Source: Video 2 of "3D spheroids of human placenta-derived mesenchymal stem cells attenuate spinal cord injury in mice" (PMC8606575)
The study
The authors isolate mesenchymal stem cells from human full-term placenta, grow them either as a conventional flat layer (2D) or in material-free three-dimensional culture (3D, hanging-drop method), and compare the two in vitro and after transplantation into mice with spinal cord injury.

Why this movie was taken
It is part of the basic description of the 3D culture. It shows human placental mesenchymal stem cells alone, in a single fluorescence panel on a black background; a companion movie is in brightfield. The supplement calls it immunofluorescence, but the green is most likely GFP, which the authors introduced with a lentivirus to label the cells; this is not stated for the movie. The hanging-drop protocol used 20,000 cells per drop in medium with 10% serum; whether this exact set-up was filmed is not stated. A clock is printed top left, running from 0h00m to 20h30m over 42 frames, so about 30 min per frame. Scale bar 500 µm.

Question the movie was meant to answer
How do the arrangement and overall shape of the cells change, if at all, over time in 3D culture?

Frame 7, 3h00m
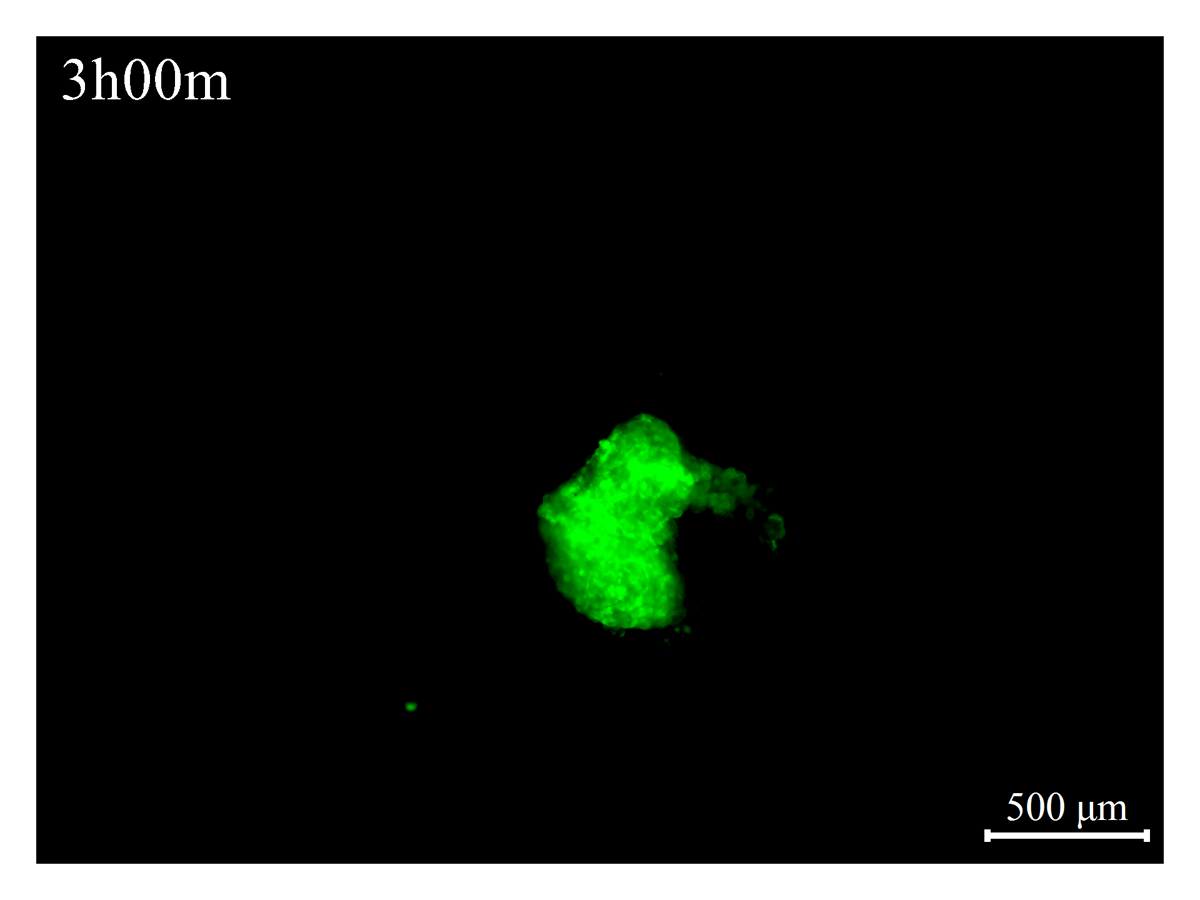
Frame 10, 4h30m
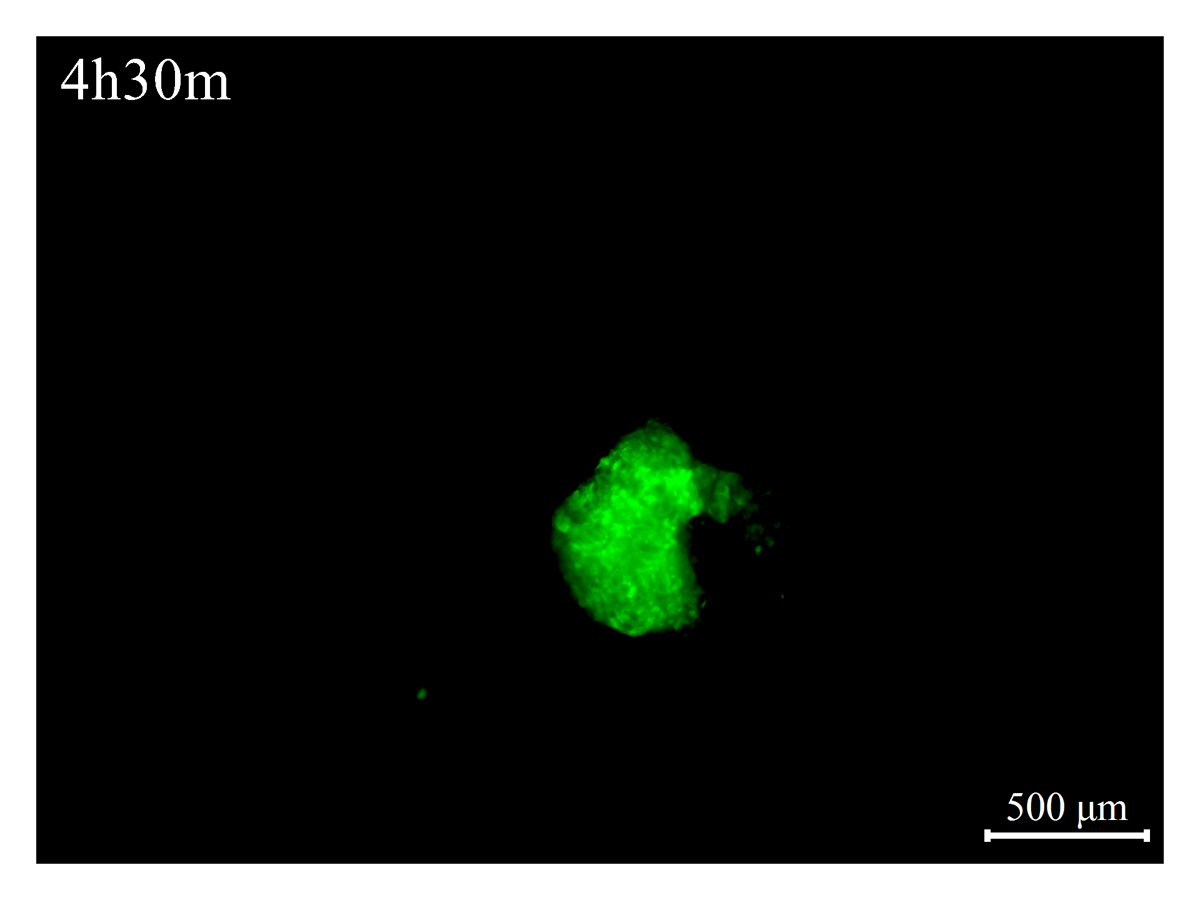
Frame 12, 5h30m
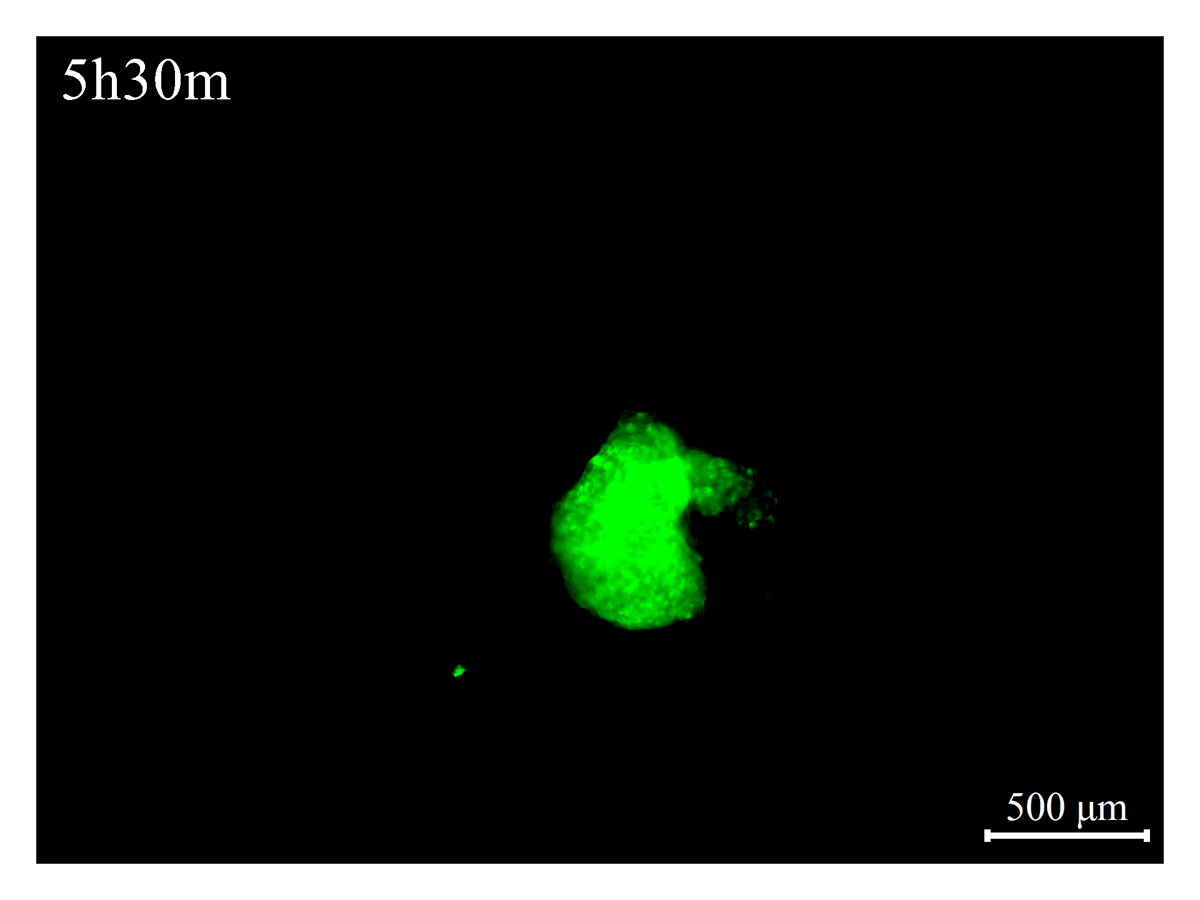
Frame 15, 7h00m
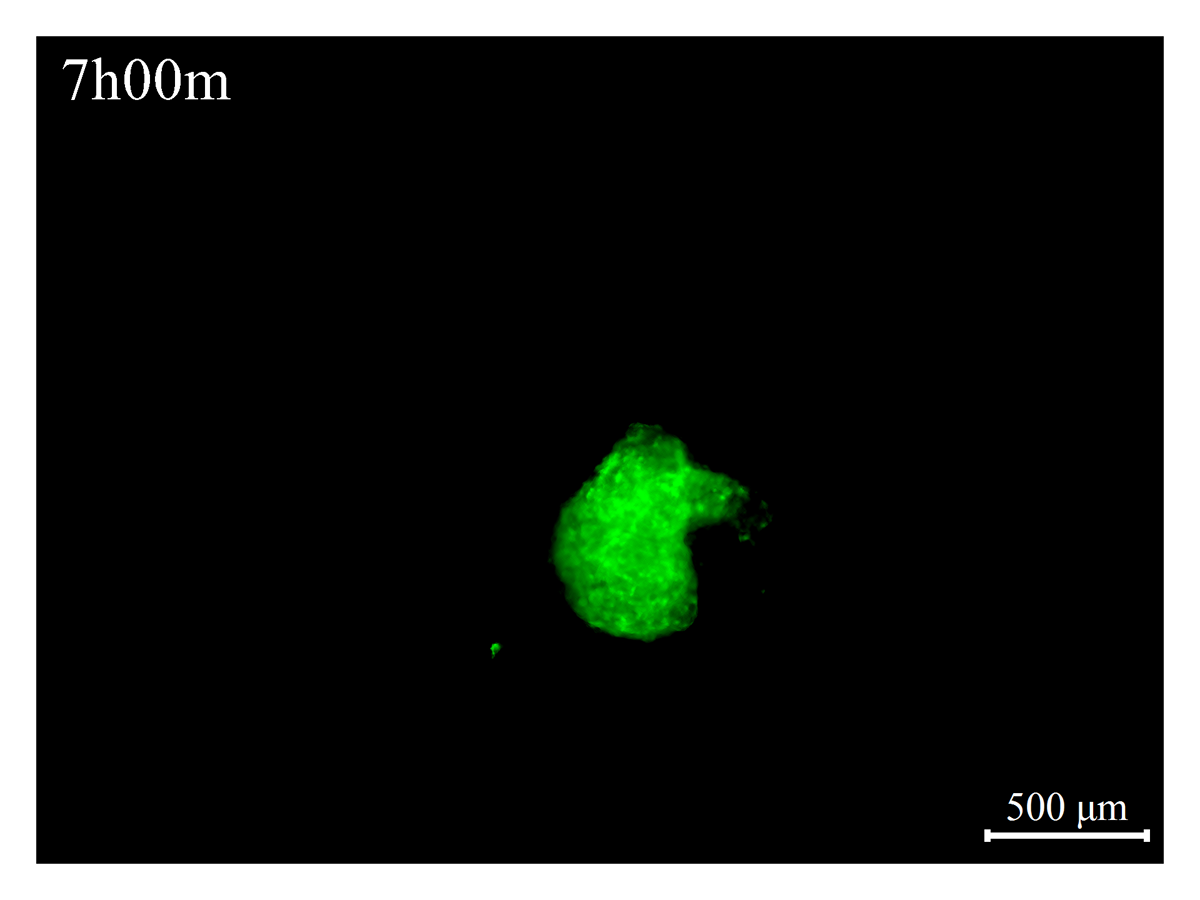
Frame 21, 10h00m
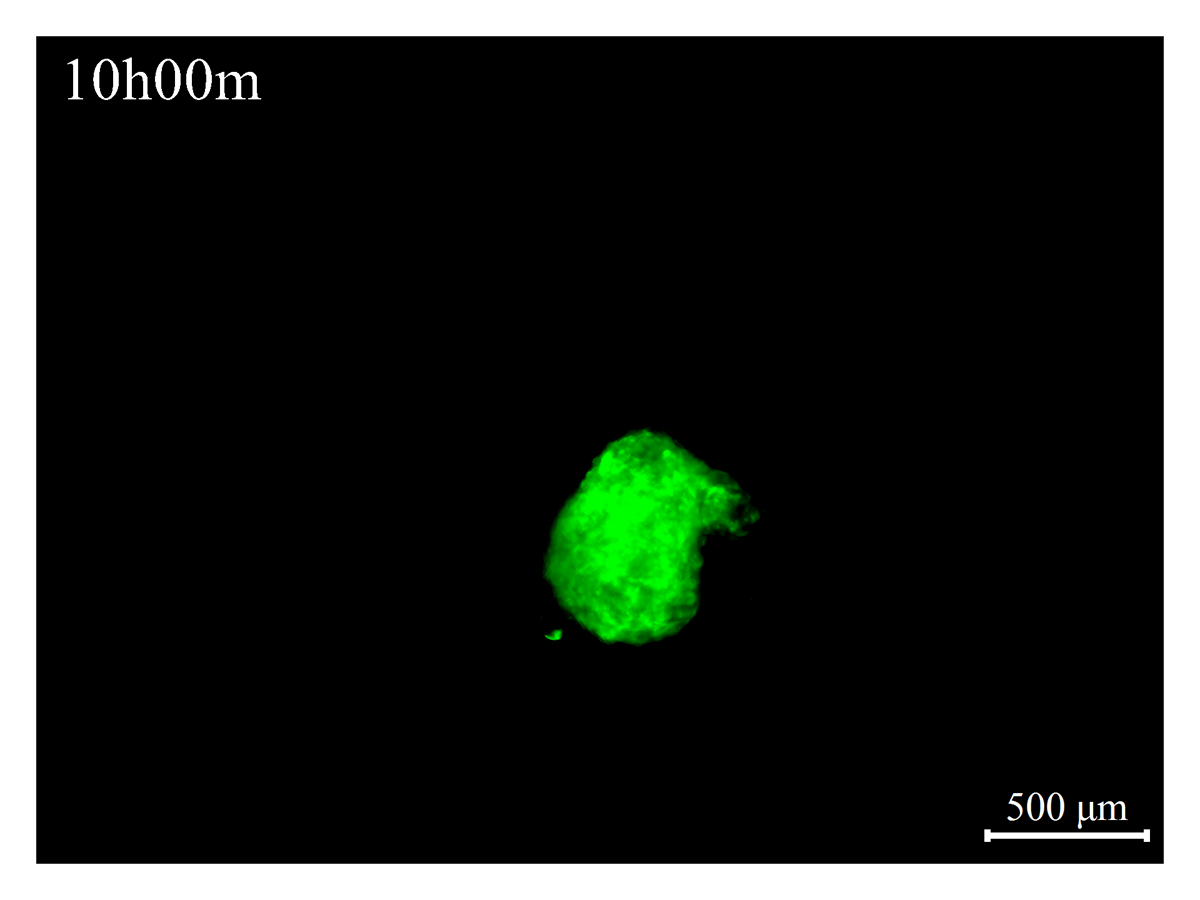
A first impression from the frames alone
Labelled cells repeatedly outline dark-centred rounded bodies, like a GFP-positive shell over a GFP-dark core. Seen: a ring of labelled cells marks the stalk tip at 3h00. An arc or oval outline with a darker inside appears to sit in the outgrowth at about 8h00-10h00, which the notes do not mention. The outlying clump shows a crescent and then a nearly full ring about 90-100 µm across at 14h30-18h00. The notch straggler shows a bright curved edge at 15h30-16h30. From the notes: brightfield shows these bodies are mostly cells without detectable GFP. Inference: labelled cells may spread over or be sorted to the outside of dark-cell clumps. They could differ from the dark cells in adhesion or tension, or be live cells wrapping dead or GFP-lost ones. For the lower-left clump, labelled cells of the main mass could be growing around it. Rim-brightening of a curved shell, or refraction of the aggregate's light at a round body, could mimic this. The outlying cell, however, was already bright when hundreds of micrometres away.

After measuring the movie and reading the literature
One dark cell clump gains a bright ring
As a ball of green-labelled placental stem cells forms, one of the four places named by the first reader, a mostly unlabelled clump that drifts in and joins the ball, gains a full green outline after contact; this looks like a single clump being absorbed, and the claim that labelled cells repeatedly form shells over dark bodies was not borne out.

A ball of stem cells forms from a ragged sheet, with loose cells and small clumps around it. The brightfield companion films the same specimen and shows that most surrounding clumps give little or no green signal. The claim was that labelled cells repeatedly form a shell over dark rounded bodies. A full ring was found at 1 of the 4 named sites, so the general claim is not supported. The decisive tests, optical sections and viability or second-colour labels, cannot be run on these files.

The one case is the lower-left clump. It starts far from the main mass with a single bright spot, rounds up to about 120 µm and drifts in. It has no shell for eleven hours. It touches the aggregate at 11h30. The share of its rim brighter than 95% of nearby tissue then climbs from 0.12 to 1.00 by 18h00. Against random places in the same aggregate, with an equal position search, the rim-to-core contrast is ordinary at frames 33-36 and rare at 37-41. Two results weaken this. The late contrast comes partly from the core going dark, and rim brightness alone is unusual only at frames 36 and 39. The core is not darker than its surroundings before frame 39. The outline becomes lens-shaped with points that run into neighbouring tissue, which looks like a clump absorbed and outlined by stretched cells. That it is enclosed, and by whose cells, is untested.

The other sites differ. At the stalk tip, labelled cells were not nearer the edge than chance in 9 of 9 frames, but the mask was coarse and its positive control failed. The notch straggler has a bright edge on one side, no brighter than the tissue beside it. A dark clump absorbed at the lower right left a dark patch without a bright rim, so the same optics did not paint a shell there.

Optics still matter. The clump's body lights up only on contact, small dark bodies have thin faint rims, and the 15h00 crescent lies where clump and aggregate overlap. Only two of the small-body controls were well centred. Summed signal does not tell one spreading cell from several, because pixels are clipped and background is included.

The paper's relevant passages mention only recruitment of surrounding cells, and Fig. 1, Sup Fig 1 and Sup Fig 2 show nothing on it. Flattened surface cells and spheroid fusion and labelled shells over unlabelled cells are known. This is one unreplicated example.

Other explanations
1. Refraction, or aggregate light passing through a translucent ball. For: the body lights up only on contact; small dark bodies at the edge have faint thin rims; the frame 31 crescent lies where clump and aggregate overlap; the core is as bright as its surroundings at 33-37. Against: no dark control reached a pixel above local p95 versus up to 480 here, but only 2 of 7 small-body measurements (frames 29, 32) were well centred. The late outline is pointed and uneven. Likely contributes at 24-35; as sole cause about 0.2.
2. The clump's own bright cell rotating or spreading, without envelopment by the aggregate. For: a cap was already elongating before contact; summed signal allows it. About 0.2.
3. General sorting of GFP-positive cells to the outside of dark clumps. Against: 1 of 4 sites; no shell in 11 h of drifting; tip cells not peripheral (weak); lower-right dark clump leaves a dark patch (70-99 versus local 151-184) with no rim pixel above p95. About 0.05.
4. Live cells wrapping dead or GFP-lost cells. No viability label. The clump compacted over hours, so was probably not wholly dead (inference). About 0.05.

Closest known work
Nearest: PMC7387529 (opened by passage): mesenchymal stem cell spheroids have surface layers of flattened cells over rounder inner cells, and fuse. Differs: fusion of matured 3- and 7-day spheroids; no clump absorbed during assembly.
PMC7788919 (opened): mouse ES mixtures filmed forming a GFP-positive shell over unlabelled E-cadherin-null cells. Differs: defined adhesion difference, other cells, shell mostly by 48 h.
PMC6315484 (opened): filmed MSC/endothelial and MSC-only spheroids, 4-20 h; internal foci and networks. Differs: no ring around an absorbed clump.
PMC4709770 (abstract only): MSCs segregate from blood progenitors in hanging drops.
Left as new: one filmed example of a mostly unlabelled clump acquiring a bright outline within hours of joining a forming MSC spheroid. No paper found on this exact event.

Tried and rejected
Aggregate segmentation that picked up the white page border. Automatic circle fit, unstable radii; centres then set by eye. First stalk-tip mask leaked to the border; the redo includes halo and debris, which biases towards finding GFP deep. Its positive control on the lower-left clump failed: no peripheral signal where one is visible (frame 13: depth 8.5 versus mean 6.9), masks merged after frame 15. So the tip result is weak and does not prove absence. First count of GFP-bearing free clumps missed the known spot and is not used; the repeat found it in frames 5, 9 and 13 only, the sole GFP-bearing one of 10-12 clumps over 200 px. Five of seven small-body control measurements were badly centred. The random-spot comparison for the lower-right clump is unfair because its ring includes empty background; it is not used. Rim brightness alone, as a separate test, was mostly not unusual.

